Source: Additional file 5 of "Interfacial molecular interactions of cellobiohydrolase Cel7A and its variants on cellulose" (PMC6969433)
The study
The authors use single-molecule fluorescence imaging to measure how long the fungal cellulose-degrading enzyme Cel7A (from Trichoderma reesei) stays bound to cellulose. They compare wild-type enzyme with a catalytically deficient mutant, each either intact or cut down to its catalytic domain ("core"), without the linker and carbohydrate-binding module.

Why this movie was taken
It is one of three wild-type core recordings. There are no cells: purified core enzyme labelled with the dye Cy5 is in oxygen-scavenging buffer over acid-treated algal cellulose fibrils settled on hydrophobic glass coated with BSA. Total internal reflection (TIRF) excites only about 100 nm above the glass, across an area about 50 µm wide. Bright spots are Cy5-labelled enzyme at the surface; cellulose itself is not shown in a separate channel. Single panel, 66 × 66 µm, 1 frame per second, playback 20 fps. Data sets were 2500 frames; this file has 2500 frames but only about 500 distinct, so its exact timing is unsure. Cy5 can also bleach.

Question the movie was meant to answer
Where on the surface do the catalytic domains bind, and how long do they stay?

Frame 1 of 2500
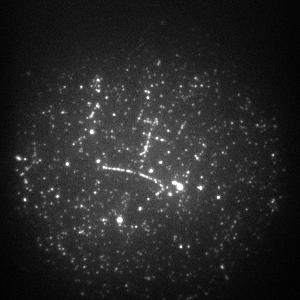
The core of Cel7A is a cellulose-degrading machine stripped of its anchor. In the intact enzyme, a carbohydrate-binding module on a flexible linker helps hold the protein to cellulose. The catalytic domain alone must bind through its own surface and its long active-site tunnel, which, from other work, threads a single chain, mainly from its reducing end [PMC10824242], and cuts off cellobiose step by step. Each Cy5 spot reports labelled enzyme held near the glass, since freely diffusing molecules blur into background. The experiment asks where these domains settle and how long each stays before it releases or its dye bleaches.

Many cores are already bound at the start. They line up as closely spaced beads along a gently curved track, roughly 14 µm from its outer end to a bend and about 17 µm with the hook beyond it. One short stretch is only thinly occupied, and shorter, sparser tracks lie nearby, including a steep one with a few beads between its lower end and the long track. These rows almost certainly trace cellulose fibrils, so the core can find cellulose without its binding module, as a truncated Cel7A does on bacterial cellulose [PMC13315674]. Hundreds of isolated spots lie between the tracks; they could be enzymes on short or sparsely occupied fibrils, or stuck to the coated glass. The few very bright blobs probably hold many dyes, as enzyme aggregates or crowded cellulose clumps. One frame cannot separate threaded from merely adsorbed enzyme, nor give residence times.

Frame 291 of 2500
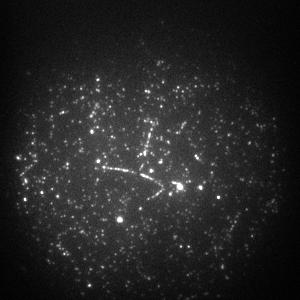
The cores are exchanging on cellulose that stays in place: some leave or bleach while others arrive from solution. The long curved fibril keeps its course and its gap, but its occupancy is redistributed. Beads thin out along the segment before the gap, become dense just after it, and fill in the hooked end for roughly another 2 µm. That is probably new binding along cellulose already there, not fibril growth.

The short track in the upper left fades, while a sparse curved row at the lower right becomes easier to follow, so some scattered spots probably do lie on fibrils. Spot density stays broadly similar, and bleaching cannot create new spots, so fresh binding must be offsetting much of the loss.

The brightest clumps mostly persist, though several dim, which suits many-dye aggregates bleaching or shedding enzyme. Beads are too crowded to tell sliding from replacement, and a site that stays bright may have changed occupants, so its persistence is not one enzyme's residence time.

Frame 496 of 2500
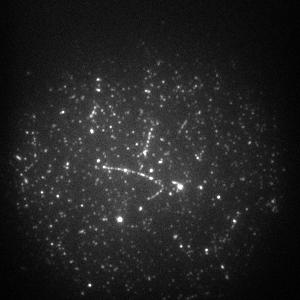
The cores keep turning over on fixed cellulose, and the main gain is a crowd of them on the stretch of the long fibril just before the gap. From about frame 320 this end of the segment brightens by roughly a third, and the signal spreads another half micrometre toward the gap before receding. The gap itself was never wholly empty: it keeps its bead near that end, and near frame 491 new signal at its far edge nearly bridges it. It is therefore probably thinly bound cellulose rather than a break between two fibrils. Arrivals from solution explain this most simply, though short processive steps by neighbouring cores could contribute and cannot be resolved here.

Elsewhere on this fibril, losses outpace arrivals. The dense segment beyond the gap loses its middle between about frames 310 and 440 and becomes separate beads, and the hook's bend dims by about a third, while the short steep fibril holds its label. Dissociation and Cy5 bleaching would look alike here. Loss is not uniform, because bright new spots join the sparse row beyond the brightest clump from about frame 420, one of them abruptly near frame 471. Those spots probably hold several labelled cores, or a small aggregate that landed whole.

The fibrils hold their course and show no visible shortening, but with cellulose unlabelled, digestion itself cannot be judged.

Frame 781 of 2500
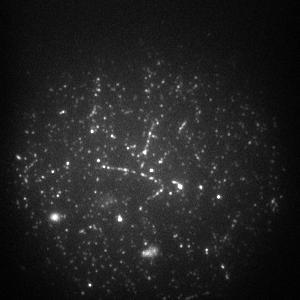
The cores keep exchanging along fixed fibrils, while much larger labelled bodies now reach the surface from solution. The long fibril's gap fades gradually, is nearly empty around frame 741, and regains one bead by the end, so its sites are occupied intermittently. That supports cellulose continuing through the gap, with sparser or less retentive binding there. Between the short steep fibril and the long one, beads roughly double in brightness near frame 620, so cores also favour that stretch. The steep fibril's small neighbour brightens too and then partly dims. On the sparse row beyond the brightest clump, bright spots fade, through release or bleaching.

A bright spot lands abruptly among the scattered spots on the left at frame 641 and stays. It appears at full strength, several times the usual step, which suits a small aggregate better than one core.

Around frame 716 a broad, faint haze appears below the hooked end. It brightens and swings through several orientations before coming to rest by about frame 741, as expected for a body that drifts in, tumbles and then attaches. A compact, bright body to its left is seen at frame 771, is absent at 776 and is back at 781, with a third faint haze nearby. All are too large to be single cores and are probably enzyme-coated cellulose fragments or protein aggregates. Their arrival says little about residence time.

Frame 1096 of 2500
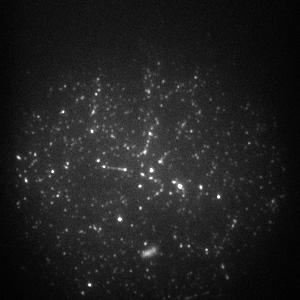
The cores keep turning over at fixed sites, but the long fibril is losing label faster than it is replaced, by about a fifth over this interval. Its gap empties again early, by about frame 831, and stays largely vacant, strengthening the case that cores bind poorly there. The hooked end thins to separate faint beads, and the segment before the gap ends as two bright sites joined by dimmer signal. Those sites may hold several cores or retain them better; release and bleaching remain indistinguishable.

Arrivals continue: a bright spot lands inside the hook's bend at about frame 841 and is still there at the end. It appears in one step, several times larger than the usual arrival, and lies off the visible track. Long-lasting signal therefore need not mean a threaded core; this is probably a small aggregate stuck to the glass.

The compact large body and the nearby haze vanish at once, by frame 786, so they were only transient visitors; such abrupt loss suits detachment better than gradual bleaching. The fuzzy body stays and becomes a smoother, rod-like shape, probably a fragment held more steadily.

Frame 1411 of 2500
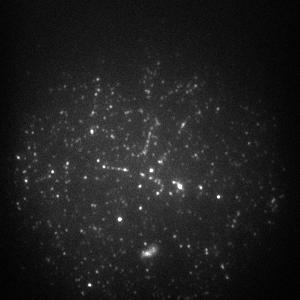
The cores' turnover is slowing: clearly fewer sites are lost or newly filled than in the opening intervals, and losses still exceed gains. Many beads on the short steep fibril are now similar and dim, as expected if crowded sites lose label while single cores keep arriving elsewhere. Its bright lower end drops near frame 1200, leaving a nearly continuous dim line. Two faint, roughly parallel rows toward the top right, already beaded earlier, are easier to follow now that fewer scattered spots surround them; they are probably sparsely occupied fibrils.

The long fibril's net loss has slowed. The segment before the gap resolves into beads between its two bright end sites, while the gap stays mostly vacant. The hook gains beads near its bend from about frame 1210 but loses its faint outer tail at about frame 1200, and a brighter bead lights up beyond the bend near frame 1380, so occupancy changes locally. Another isolated spot, above that segment, is bright only from about frame 1225 to 1260: a brief visit or rapid bleaching.

The large body stays put, but its brightest part shifts between its ends, so it is probably a flexible or partly tethered aggregate, less steadily held than I suggested. The brightest compact spots barely change, consistent with many-dye clumps.

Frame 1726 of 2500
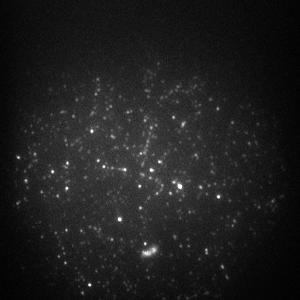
The cores keep exchanging on fixed cellulose, with new binding again marking stretches that had faded. Below the short steep fibril, beads had dimmed to about a third of their earlier brightness; from about frame 1490 they brighten again and nearly meet the long fibril just past the gap. Cores have marked this stretch since the start, so the two fibrils probably cross or touch there, and the return shows that its binding sites had not been lost. Faint beads also return along the hook's tail, reaching toward a spot that had looked isolated, so that spot may sit on cellulose.

On the long fibril, faint beads partly bridge the gap from about frame 1460 to 1690, then vanish, which again suggests limited occupancy. The bright outer end site dims until about frame 1610 and later recovers, so new cores can refill it; bleaching alone could not do this.

A bright spot appears abruptly at frame 1476 on the sparse vertical row at the left and remains in every frame afterwards. It arrives in one large step, as a small aggregate would, although several cores or a replacement between sampled frames are possible.

The large body sharpens into several compact points without moving away, probably settling closer to the glass.

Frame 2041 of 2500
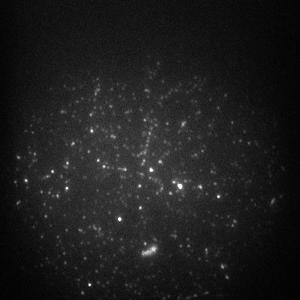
The cores keep sampling fixed cellulose, and staggered arrivals and losses change sites one at a time. Beside the bright spot left of the sparse vertical row, a short row brightens near frame 1731 and remains; faint beads had already marked part of it, so it is probably another small fibril. The foot at the short steep fibril's lower end, pointing to one side, stays occupied much as before, which fits a side strand or a crossing fibril.

On the long fibril, a bead appears just inside the gap-side end site by frame 1779, stays visible until about 1950, then fades. The end site itself loses about a third of its signal in one step near frame 1836, as when one or a few of several dyes bleach or their cores leave together. Very faint signal briefly reaches the far edge of the gap near frame 2035. These could be independent binding events; sliding cannot be shown. The hook's bend stays occupied, more dimly, while its tail empties again, so retention or rebinding differs along one curve.

The vertical row keeps its two bright end spots while the beads between them fade slightly. The large body stays in place, its separate points merging into a rod, so it has not settled into a fixed shape.

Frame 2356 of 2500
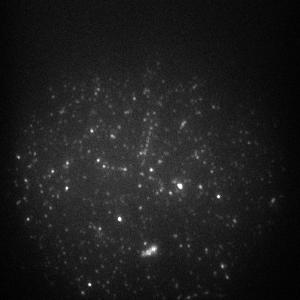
The cores are now close to a steady state: visible spot number and the label on the long and steep fibrils barely change, although individual sites still switch on and off. Losses are therefore local. Beads between the short steep fibril and the long one drop sharply near frame 2290 and their link is barely marked afterwards. The upper of the paired rows toward the top right loses an inner bead near frame 2130, while the lower row keeps its beads. Release and Cy5 bleaching could both contribute.

Fresh binding continues. On the long fibril, the inner of the two outer beads dims around frames 2146–2201, then brightens again by 2221–2241, most simply through rebinding at a favourable site. A bead on the upper steep fibril brightens near frame 2100 and dims gradually by the end, giving one site's visible occupancy rather than a proven single-enzyme dwell.

A bright isolated spot at the upper left is seen only from frame 2195 to 2205, too brief for stable retention, while another appears abruptly at the far left at frame 2336 and is still present at the end. The large body remains attached.

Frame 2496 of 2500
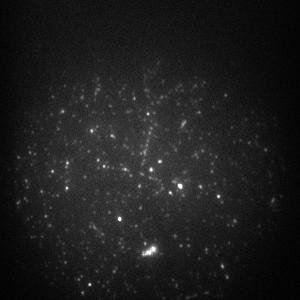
The cores hold a near-steady occupancy on the main fibrils while single sites switch. Beads partly recover below the short steep fibril, again extending its lower end toward the long one, so that stretch can still bind. Above its upper end, the lower of the two rows toward the top right can be followed down toward the steep fibril, clearest from about frame 2449. Its overall signal has hardly changed, so this is probably the same fibril seen against fewer spots, perhaps crossing or touching.

A bead appears abruptly beside the long fibril's gap at frame 2376 and remains, dimmer, at the end. It lies about 1 µm to one side of the fibril's line, so it need not be bound to that fibril. The stretch from the gap to the hook's bend keeps its low signal, while the outermost bead dims from about frame 2390. The left vertical row gains faint beads between its two persistent end spots.

Single visits differ widely: the far-left spot fades from about frame 2380, and the bright site above the steep fibril appears near 2361, vanishes by 2416 and returns by 2491. The large body brightens over the last 50 or so frames, by about a third. Recurrent binding at fixed places is the movie's clearest answer to where cores bind; true dwell times require tracking each spot and correcting for bleaching.

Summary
The core of Cel7A binds cellulose through its own surface and active-site tunnel, without a binding module. Cores from solution replace some of those lost from fixed fibrils by release or Cy5 bleaching. At frame 1 they densely mark a long curved fibril and several shorter ones, and already link the short steep fibril to the long one, probably at a crossing or contact. By frame 496 they have crowded just before the long fibril's thinly bound gap and nearly bridge it. By frame 1411 the gap is largely vacant, the hook's tail has faded and the beads are dimmer. A large fuzzy body, probably an enzyme-coated fragment or aggregate, drifts in around frame 716, tumbles, settles by 741 and stays.

Turnover slows as the movie runs. Abrupt arrivals and losses both fall by more than half, losses lead throughout, and the long fibril ends at about a third of its starting signal; from about frame 2000 occupancy is nearly steady. Bleaching, less labelled enzyme in solution or loss of sites could explain this. Arrivals do not slow steadily in a second wild-type core recording, and do slow in one inactive-core recording, so digestion of sites is not needed to explain it. Frame-based times remain uncertain.

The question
The movie answers where cores bind partly, and how long they stay hardly at all. Cores repeatedly occupy the same curved and straight rows (frames 1, 496, 1411, 2041, 2496), almost certainly cellulose fibrils, though cellulose has no channel of its own. Many isolated spots could lie on sparse fibrils or on coated glass.

Visible occupancy ranges from brief, such as the upper-left spot seen only at frames 2195–2205, to persistent, such as the spot inside the hook, present from 841 to the end. That spot arrived in one step several times the usual size, so it is probably an aggregate. Persistence may reflect replacement or several dyes, and disappearance may be bleaching: in another study, Cy5-labelled Cel7A stayed about 79 s, with dye bleaching at about 110 s [PMC10824242]. Dwell times here need single-spot tracking, bleaching correction and verified timing.

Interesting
First, two sites at the ends of the long fibril's left segment outlast the dimmer beads between them (frames 1096–2496). One loses about a third of its signal in a single step near frame 1836, which suits several dyes at one place. They could be defects or chain ends that retain or recapture cores, or small aggregates. I am confident of the pattern, but not the cause. Bleaching-step counts and comparison with the inactive core would help.

Second, the poorly occupied gap lies beside the probable contact with the steep fibril. The contact might block binding or lift cellulose out of the evanescent field, although cores nearly bridged the gap at frame 496. My confidence is low; cellulose staining with atomic force microscopy of the same field would test it.

Third, the large body keeps its signal, with fluctuations, from frame 741 while the fibrils around it dim, and it brightens only in the last 50 or so frames. It may hold many dyes and keep collecting cores, or move slightly relative to the glass. I am confident that it does not fade, but the late rise could be another fluctuation. Paired TIRF and epifluorescence, then washing out free enzyme, could separate these.

